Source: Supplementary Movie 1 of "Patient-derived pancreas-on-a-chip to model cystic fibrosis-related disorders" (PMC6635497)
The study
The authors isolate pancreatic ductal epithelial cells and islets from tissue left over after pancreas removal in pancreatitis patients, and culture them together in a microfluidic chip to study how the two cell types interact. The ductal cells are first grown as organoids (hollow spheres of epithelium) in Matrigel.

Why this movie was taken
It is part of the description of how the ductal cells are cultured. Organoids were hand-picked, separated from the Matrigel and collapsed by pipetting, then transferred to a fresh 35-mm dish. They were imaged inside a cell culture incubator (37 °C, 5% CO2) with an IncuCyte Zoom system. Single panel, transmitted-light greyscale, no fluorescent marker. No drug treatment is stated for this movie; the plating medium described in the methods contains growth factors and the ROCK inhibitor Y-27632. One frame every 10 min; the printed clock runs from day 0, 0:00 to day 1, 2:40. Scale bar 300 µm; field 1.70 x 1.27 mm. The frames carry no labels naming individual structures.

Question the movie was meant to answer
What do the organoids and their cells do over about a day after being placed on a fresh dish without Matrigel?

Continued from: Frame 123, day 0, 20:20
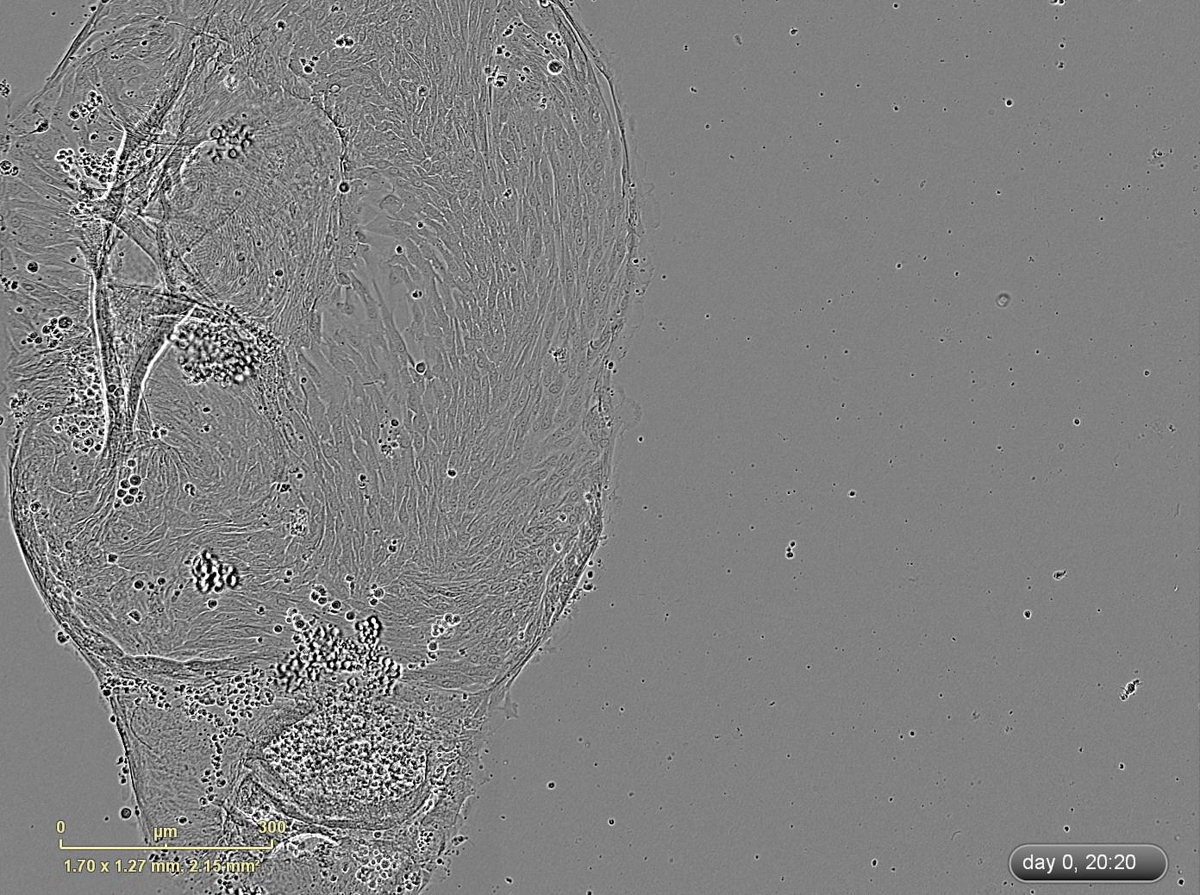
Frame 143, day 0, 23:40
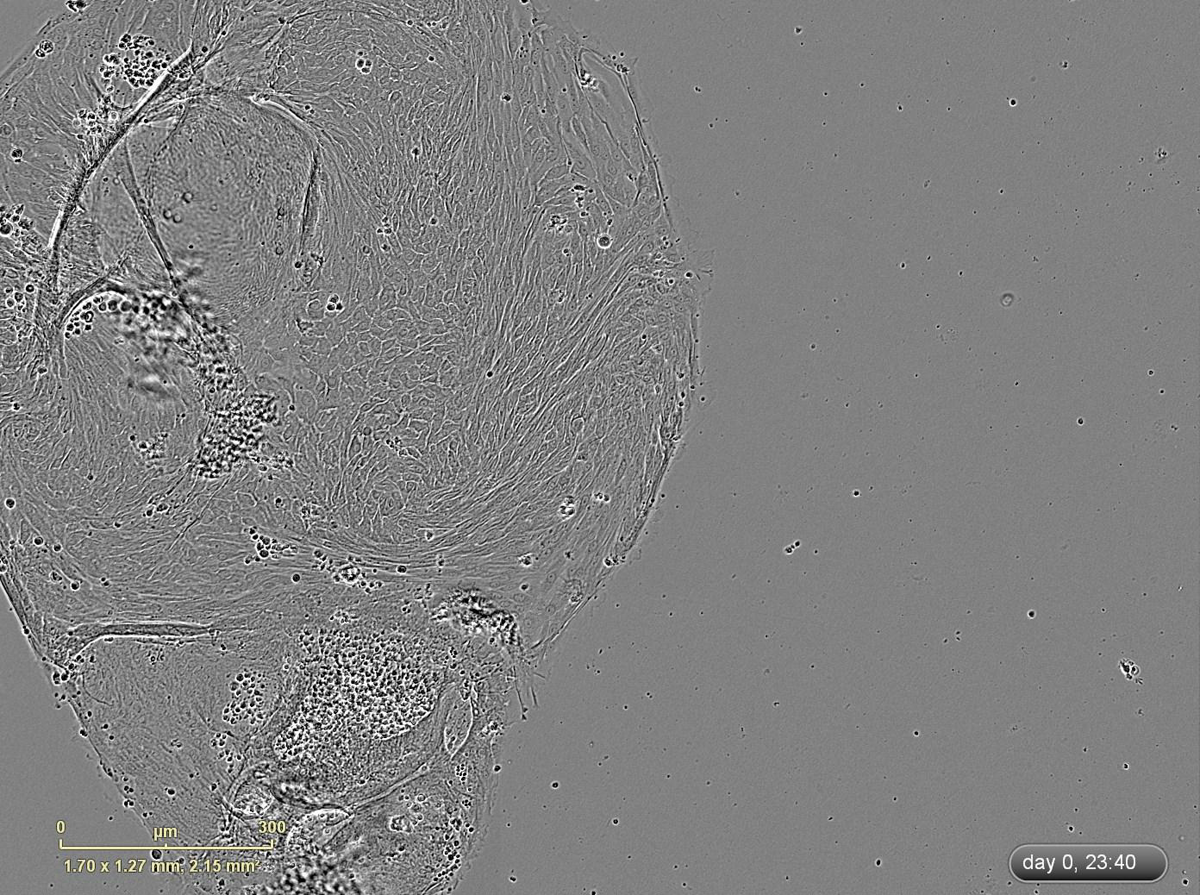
The combined epithelium is now remodelling its edge and interior together, and the right front has regained speed. After its slowdown by 20:20 it advances about 100 µm at its middle but only about 25–40 µm higher up, so that slowdown was not a plateau. The middle bulged first, where the edge band was broken. Elongated cells now fan toward fine protrusions there, so a local loss of band tension may have freed leading cells, though recruitment from behind could also contribute.

Inside, the small smooth gaps between elongated cells have closed, and many of those cells have become polygonal, as cells from the thick body probably redistribute and relieve local stretch. One rounded patch among the simplifying cords behaves differently. It has become ringed by a sharp arc, and its cell texture fades to about half that of the sheet around it, which stays crisp. Its surface is probably leaving the focal plane as epithelium lifts off the dish, perhaps over fluid, although cells thinning under stretch would also lose contrast.

Between the organoids, the dense band has drawn up into a shorter, blunt-ended cord. Beyond its tip, cells run together without a clear boundary, which strengthens the case for merging, although junctions remain unproven. The second organoid's granular core has lost its neat oval rim and shifted about 40 µm toward the contact, consistent with its wall continuing to open and flatten.

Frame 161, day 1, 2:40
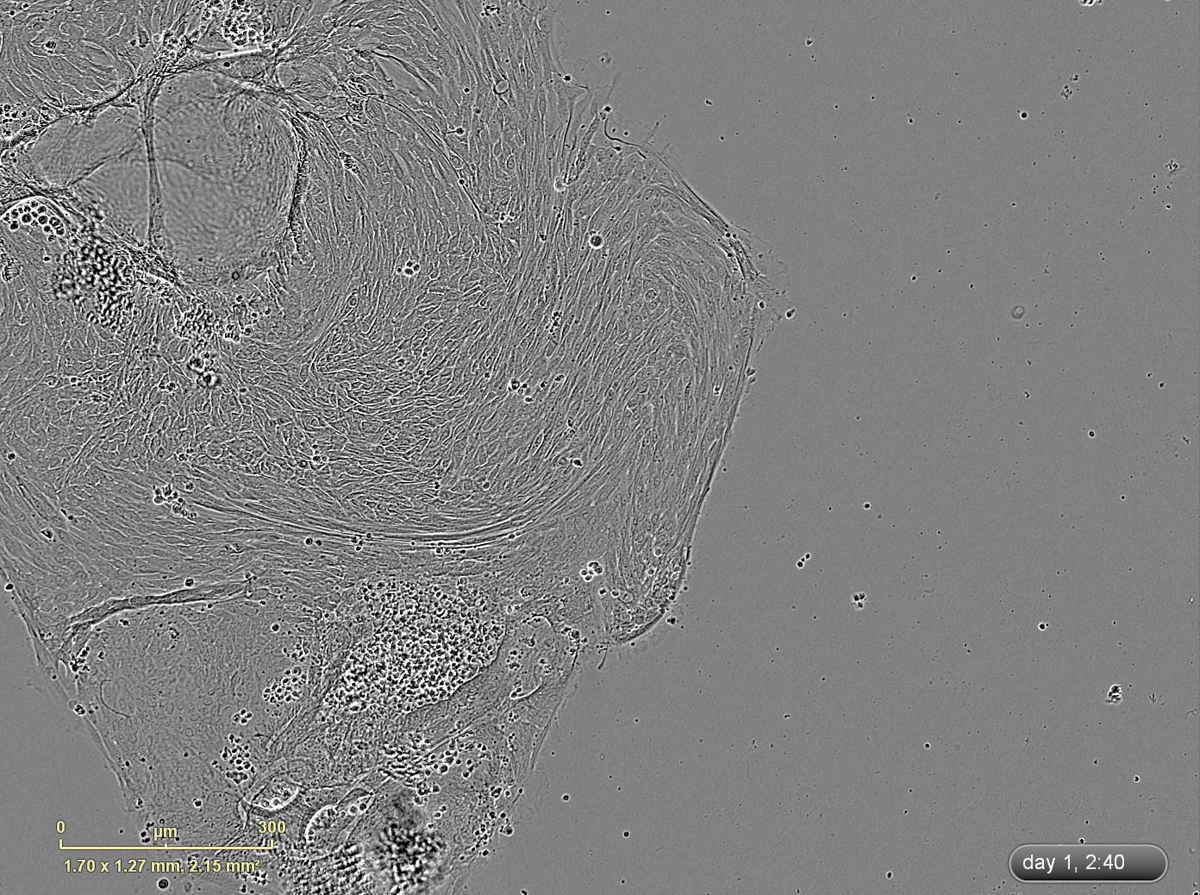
The epithelium is now flowing as one tissue as well as advancing. The right front moves out another 80–90 µm at its upper bulge and roughly half to two-thirds of that lower down, while the margin above the bulge retracts by several tens of micrometres, so outward traction and edge tension are shifting locally. Behind the bulge, elongated cells curve into a whorl. The interior polygons have given way to narrower, aligned cells, so my reading of relieved stretch described a temporary state.

The contact between the organoids is also moving. The dense cord lengthens and swings upward, and the second organoid's granular core moves about 70 µm toward the large sheet, beside a strengthening bundle of parallel cells. This supports mechanical coupling, probably through junctions, though active crawling could contribute.

In the thick body, the cords now frame the rounded patch, 200–300 µm across, whose cell texture has kept fading while the sheet around it stays sharp. A change this gradual fits epithelium lifting into a blister or dome over trapped fluid better than a passing blur, but a thinning, stretched fold is not excluded. After a day, the collapsed organoids have become largely a continuous sheet, with incompletely flattened remnants.

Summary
Ductal epithelium freed from Matrigel gave up its folded 3D form for a flat sheet, probably through a contest between cortical contraction and integrin-based traction. Contraction came first: the longer settled organoid shortened from nearly 600 to about 460 µm by 0:40. Spreading then overlapped with refolding of the body: a thin, radially lined patch opened on one flank by 1:30, its margin crept outward to 2:30, advanced about 25 µm in the next hour, and then kept close to 30 µm per hour until 7:00. The thick body shrank as elongated cells streamed out behind a continuous margin, so unfolding and flattening probably supplied most of the early sheet; later division cannot be excluded. By 13:40 the sheet was roughly 700 µm across, and its right front advanced some 500 µm between 3:30 and day 1, 2:40, at an uneven pace. The lobed organoid drifted for hours, showed a narrow fringe by 13:40 and a clear sheet within the next hour. At least two other organoids stayed afloat and never attached in view. The two sheets met by 20:20 and afterwards moved together, leaving cords, a smooth rounded patch and a granular core incompletely flattened.

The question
The two organoids that stayed in view attached and spread as cohesive epithelium, mostly without scattering into single cells, and their sheets became continuous. The movie answers this clearly at tissue level: 0:00 and 0:40 show compact organoids, 1:30 to 3:30 the first sheet, 7:00 and 13:40 its expansion, 14:00 to 17:00 the second outgrowth, and day 1, 2:40 the combined tissue. At cell level the answer is partial. Without markers, the frames do not establish ductal identity, apical–basal polarity, junctions, division or death, or whether Y-27632 affected the timing. With so few organoids, and part of the tissue outside the field, typical attachment rates cannot be judged. The organoids left floating may not be equivalent to the spread ones: human pancreatic ductal organoids kept in suspension without matrix shrink and turn apical-out over about 48 h (PMC10307727), which this movie cannot show.

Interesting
The rounded patch among the cords loses cell texture steadily from 20:20 to the end while the sheet around it stays sharp. It could be a dome lifted by ion and fluid transport, which would mean transport function survives plating; in other epithelia, confluent sheets often form fluid-filled domes (PMC10690596). It could also be a stretched, thinning fold. My confidence is moderate that the surface lifts and low that transport is the cause. Confocal z-stacks, with forskolin and CFTR or sodium-channel inhibitors, would distinguish these.

After 20:20 the right front advanced farthest where its edge band was broken, suggesting that a tensile cable restrains leading cells. My confidence is moderate for the association and low for the cause. Live actin and myosin labels with laser cuts of the band would test it; Y-27632 washout would show how much depends on ROCK.

Interior cells shifted from elongated to polygonal and back to elongated, with a whorl behind the advancing bulge. This could reflect changing tension and crowding, or partial epithelial–mesenchymal transition; stromal cells could also contribute. I am confident of the pattern, not its cause. Nuclear tracking, traction microscopy and KRT19, E-cadherin and vimentin staining would help.

